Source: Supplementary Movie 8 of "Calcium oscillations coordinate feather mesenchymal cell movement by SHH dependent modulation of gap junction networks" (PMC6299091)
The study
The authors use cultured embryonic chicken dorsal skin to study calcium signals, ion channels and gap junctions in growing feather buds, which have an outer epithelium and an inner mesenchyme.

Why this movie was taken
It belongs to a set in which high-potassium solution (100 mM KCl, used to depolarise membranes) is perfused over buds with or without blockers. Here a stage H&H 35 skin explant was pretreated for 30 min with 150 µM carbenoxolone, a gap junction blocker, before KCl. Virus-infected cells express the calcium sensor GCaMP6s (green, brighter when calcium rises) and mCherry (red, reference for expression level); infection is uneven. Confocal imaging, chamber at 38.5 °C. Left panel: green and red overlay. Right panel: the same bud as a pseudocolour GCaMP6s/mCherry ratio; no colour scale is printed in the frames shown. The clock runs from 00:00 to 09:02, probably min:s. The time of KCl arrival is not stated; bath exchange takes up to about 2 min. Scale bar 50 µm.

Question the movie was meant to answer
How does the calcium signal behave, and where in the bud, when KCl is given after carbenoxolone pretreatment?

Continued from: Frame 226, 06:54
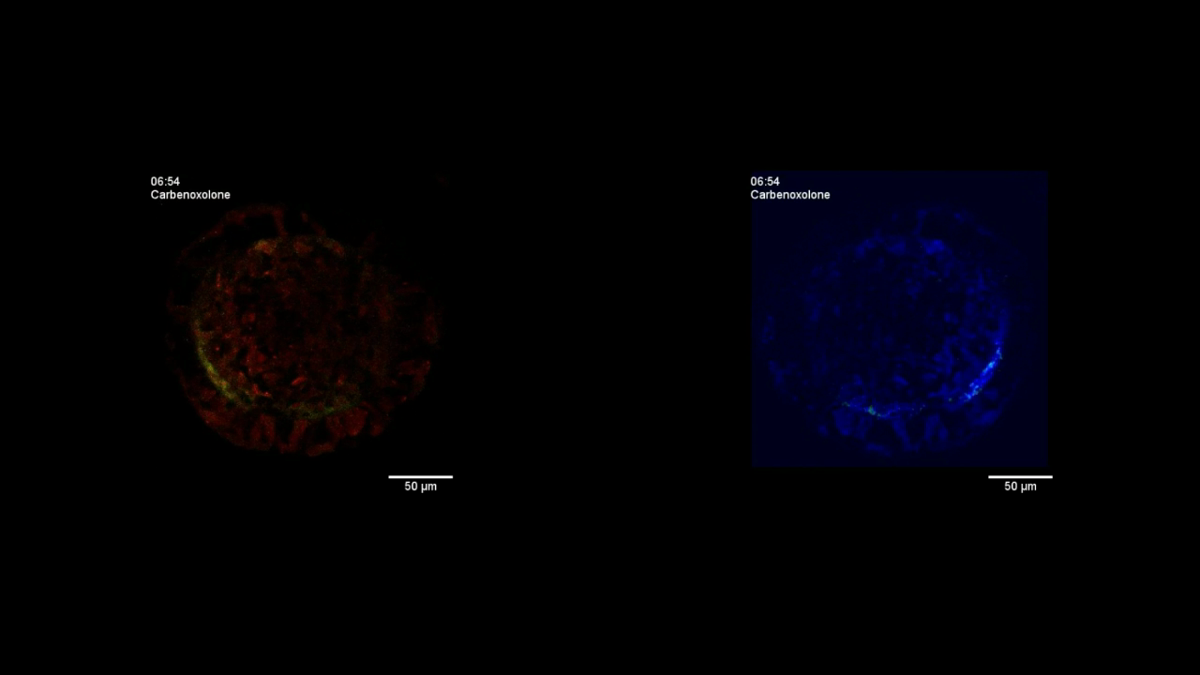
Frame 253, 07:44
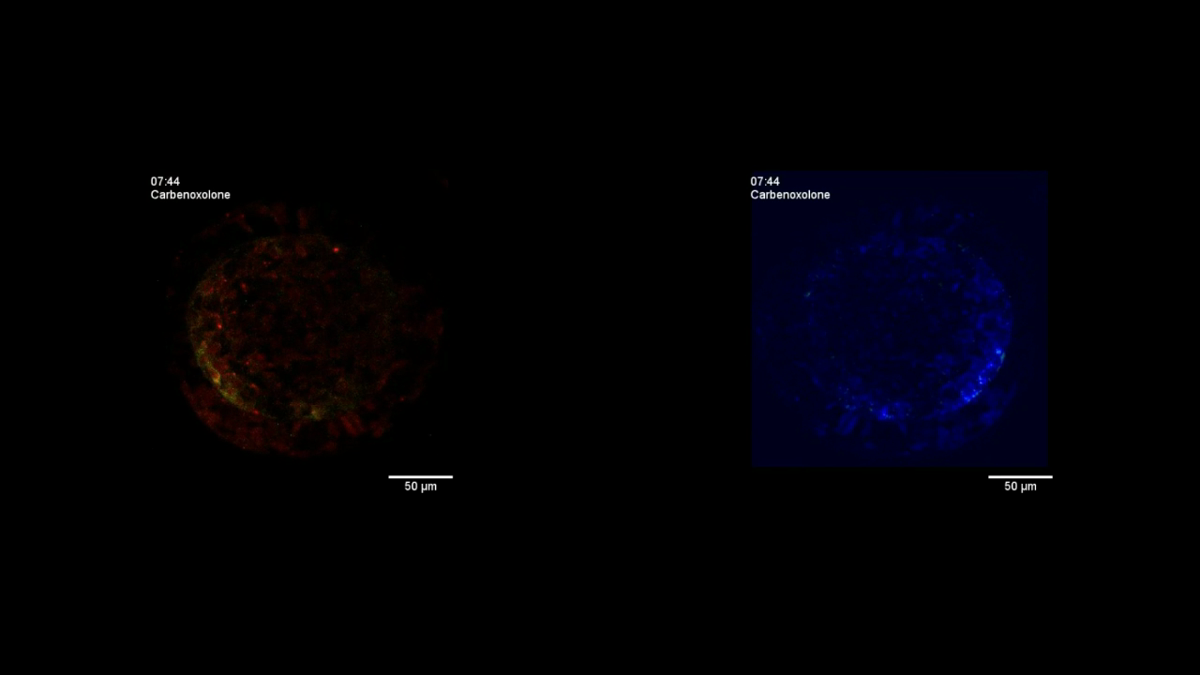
The border band keeps its raised calcium signal for another 50 seconds while easing. Its GCaMP6s stays nearly constant, but mCherry along it goes on rising, so its ratio falls by about 15% by 07:44 and it looks broader and more broken. On the old arc, the other patch thins to scattered specks and a small cluster. The points flicker independently, and no front passes along the border or inward.

About 100 seconds into washout K+ is falling but may not be gone: in the undrugged companion bud the calcium response took about two minutes after the label change to fall by half. The easing could therefore be slow repolarisation, but the section moves again, most sharply around 07:07, and rising mCherry means new cells are still entering.

The mesenchymal core shows no GCaMP6s brightening. Its ratio creeps up only because mCherry there has fallen by more than a third since the end of KCl while faint GCaMP6s stays level. So many infected core cells have left the section that its silence now says less about a late response than it did during KCl.

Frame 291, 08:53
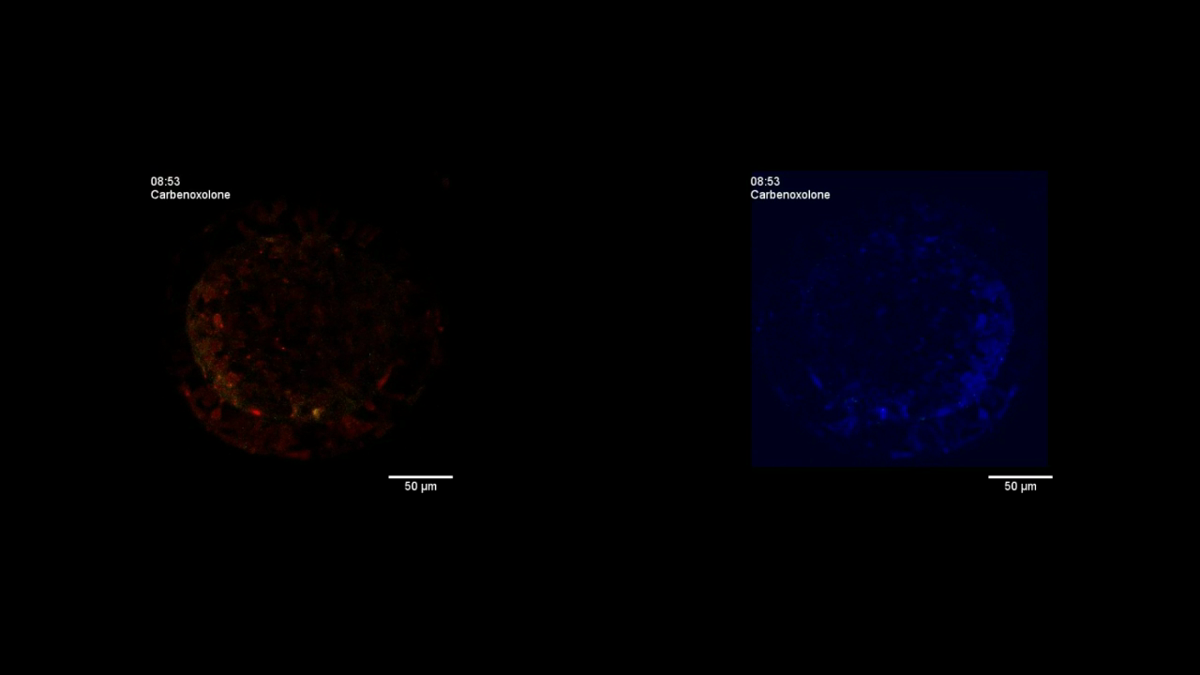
Border cells now lose most of their raised calcium signal, nearly three minutes into washout. Along the band the GCaMP6s/mCherry ratio eases until about 08:09 and then falls faster, by about a quarter, to a diffuse low level with few bright points by 08:53. GCaMP6s dims there by about a third while mCherry falls only about a tenth, so loss of labelled cells explains little of it.

The decline is not confined to the band. The flank and the old arc lose similar fractions of their ratio, and the mesenchymal core falls slightly too, while the epithelium, already low, does not change. Only a small cluster farther round the border keeps its GCaMP6s. A fall shared by the rim suggests a common cause, with no front moving along the border.

Pumps clearing calcium as K+ finally leaves would do this, at about the pace at which the undrugged companion bud recovered. However, the border also faded before KCl, so decline alone does not identify a K+ response. Cell outlines change from about 08:20, when elongated mCherry-positive cells appear in the outer epithelium, and again around 08:40, so the section is still moving; bleaching may add to this.

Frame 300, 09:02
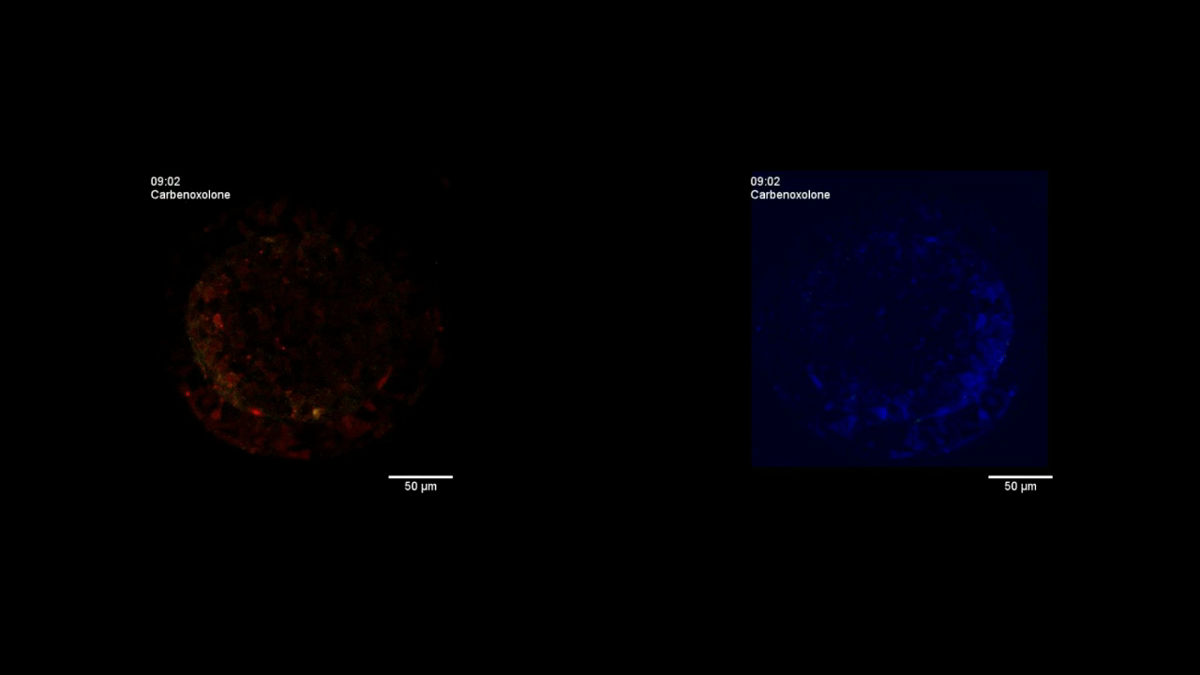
The bud ends the movie at rest, with no calcium rise in the mesenchymal core or outer epithelium about three minutes into washout. Border cells hold the diffuse, low GCaMP6s/mCherry ratio they had reached by 08:53, and only single specks come and go. Nine seconds without recovery fits calcium settling at a lower level, but does not separate pumping after repolarisation from drift or bleaching. Core mCherry has fallen to about half its level under KCl, so this late silence is weak evidence.

Over the whole recording, KCl after carbenoxolone produced no rise in the core and no front from the border. What it did accompany was a local rise on the flank, about 50% above the pre-KCl level in the same plane by 06:02. In the undrugged companion bud, core and rim rose together about sevenfold. This contrast is consistent with mesenchymal cells needing gap-junction coupling to respond together, but the drug may also have reduced calcium entry directly, as it does in retina (PMC3146487). Testing calcium entry in dissociated, uncoupled mesenchymal cells under carbenoxolone would help to decide.

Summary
The feather bud pairs an outer epithelium with a mesenchymal core. High KCl should depolarise both, opening voltage-gated calcium channels where cells have them, while gap junctions could let neighbours respond together. Carbenoxolone should close those junctions.

During the pretreated baseline (to 03:00), core and epithelium were quiet. Cells in an arc along one side of the probable epithelial-mesenchymal border had a high GCaMP6s/mCherry ratio at 00:00, which declined from the start; bleaching or a general fall in calcium probably contributed, since every compartment lost some signal. Under labelled KCl (03:00 to 06:04), the core stayed low. The section shifted from 03:13 to 03:57, held, and moved back from about 05:29, so that at 06:02 it again showed the pre-KCl plane. In that matched plane GCaMP6s in the flank rim was about 50% higher than before KCl with mCherry unchanged, the adjoining stretch about 20% higher, the core about a tenth lower. The flank faded after washout began. The section then left that plane for good, and a different stretch of border, about 50 µm long, came into view bright by 06:46; the whole rim faded between about 08:09 and 08:53. No front crossed the core or ran along the border.

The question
Mostly answered. After carbenoxolone, KCl produced no calcium rise in the mesenchymal core or outer epithelium, and only a modest, local rise in rim cells on one flank. That rise built during KCl, but in one bud with spontaneous border activity it cannot be credited to KCl with certainty. The clearest evidence is 04:40 to 06:02. Later frames add little, because core mCherry halves as the section moves.

The companion movies give the scale. In an undrugged stage 35 bud, core and rim rose together about sevenfold, starting some 75 s after the KCl label and peaking about three and a half minutes after it. With PMA, another gap-junction blocker, the core still rose about threefold. The near absence of a core response here is therefore unlikely to reflect slow K+ delivery. Lost coupling fits, as stage 35 bud mesenchyme is normally well coupled to dye (PMC11161087). Direct inhibition of calcium entry also fits, as carbenoxolone blocks depolarisation-driven calcium signals in retinal neurons (PMC3146487, PMC9328419). A weakly responsive bud is not excluded by one example.

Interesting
The flank rim rose under KCl while the core did not. Rim cells may have more calcium channels or receive more K+, or carbenoxolone may spare them. Confidence is moderate that the rise is real, since the plane and mCherry matched, and low on cause. Test: repeat in several oriented buds, with and without nifedipine, using z-stacks.

Border cells on one side had a raised, flickering ratio before KCl that decayed over two minutes. This could be spontaneous or handling-induced calcium activity where epithelium and mesenchyme exchange signals. Confidence is moderate that it precedes KCl, low on cause, since uneven infection can inflate the ratio. Test: image undrugged buds for longer before KCl, then remove external calcium or deplete stores.

The section moved away and back during KCl, then steadily after washout began. KCl could make cells swell or contract, but a similar shift occurred near 01:23, before KCl, so mechanical or focus drift is likelier for that part. Test: track bud volume with a membrane marker during flow-only and osmolarity-matched switches.

